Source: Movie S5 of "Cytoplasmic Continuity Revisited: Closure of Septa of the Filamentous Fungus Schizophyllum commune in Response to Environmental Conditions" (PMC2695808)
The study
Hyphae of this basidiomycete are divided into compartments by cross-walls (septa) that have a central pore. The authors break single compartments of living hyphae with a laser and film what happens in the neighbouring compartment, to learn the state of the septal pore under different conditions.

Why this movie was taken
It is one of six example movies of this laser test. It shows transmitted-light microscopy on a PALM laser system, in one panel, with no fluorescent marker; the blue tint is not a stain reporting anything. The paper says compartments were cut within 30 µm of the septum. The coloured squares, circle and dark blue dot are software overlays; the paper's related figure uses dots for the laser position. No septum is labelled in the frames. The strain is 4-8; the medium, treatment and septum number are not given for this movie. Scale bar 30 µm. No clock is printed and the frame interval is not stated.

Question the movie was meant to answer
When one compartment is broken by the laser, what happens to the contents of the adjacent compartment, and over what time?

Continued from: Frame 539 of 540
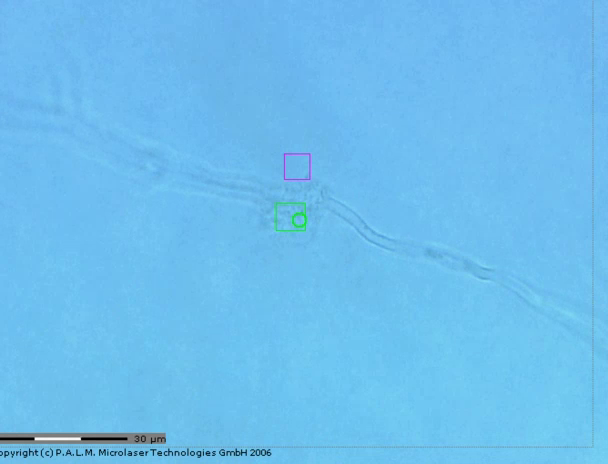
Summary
A hypha of *Schizophyllum commune* is a turgid tube divided by septa whose central pores can let cytoplasm pass between compartments. Breaking one compartment drops its pressure, so an open pore should let the neighbour drain towards the wound. Through frame 119 the hypha was intact, with cytoplasm and a probable vacuole nearly still. By frame 121 the laser had cut it, leaving a gas bubble of 13-14 µm that was gone by frame 209 and a complete break surrounded by debris.

The septum, about 26-27 µm from the tear, stayed in place as a dark spot and then a line. Contents moved past it toward the wound. In frames 135-145 the dense cytoplasm beyond it gave way to pale fluid while a pale front advanced on its wound side. In frames 159-209 another dense column drained past it, until both sides were about equally pale. Slower movement followed: a vacuole-like body crept forward in frames 285-330, a clear body against the septum vanished in one frame at 394, and another slid about 7 µm toward the septum in frames 420-470. It then stopped with a dark mass 3-4 µm long packed against the septum, and stayed so to frame 539. The walls kept their width throughout.

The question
After the break, the adjacent compartment loses much of its dense contents through the septum, first in a surge within about 25 frames of the cut, then more slowly. The pore was therefore very probably open when the compartment was cut. Movement toward the septum can be followed until about frame 470, some 350 frames after the cut, and is absent from about frame 475, which fits a pore that closes slowly after major outflow. In the study's Movie S1, captioned as a closed septum, the neighbour instead stays densely grey after the cut.

The pore and any plug are not resolved, so the stop could also reflect spent pressure. Movement between the traceable bodies is inferred, part of the contrast change is focus, and the bubble hid the outflow at the wound. Without a clock, no time in seconds can be given. The branched side was too blurred to judge.

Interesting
First, the neighbour emptied in pulses, with dense cytoplasm and clear bodies alternating at the septum. Vacuoles much wider than a pore may obstruct it briefly until they deform or burst, as the body lost at frame 394 might have done. Confidence is low, because no passage is seen. A vacuolar membrane dye filmed faster through the cut would test this.

Second, flow stopped as dark material packed against the septum's intact side. The outflow itself may help to sweep plugging material into the pore, or the pore may close first and cytoplasm pile up behind it. The septal pore cap is reported to block pores in this group of fungi (PMC10023807). Confidence is moderate that flow stopped and low for the mechanism. A tagged pore-cap protein filmed through the cut would show which comes first.

Third, both the opened compartment and its drained neighbour kept roughly their width, suggesting a wall that is stiff and only slightly stretched by pressure. Constant width is therefore a poor sign that contents were retained. Confidence is moderate. Width measured at fixed focus before and after cutting, with and without partial wall digestion, would test this.

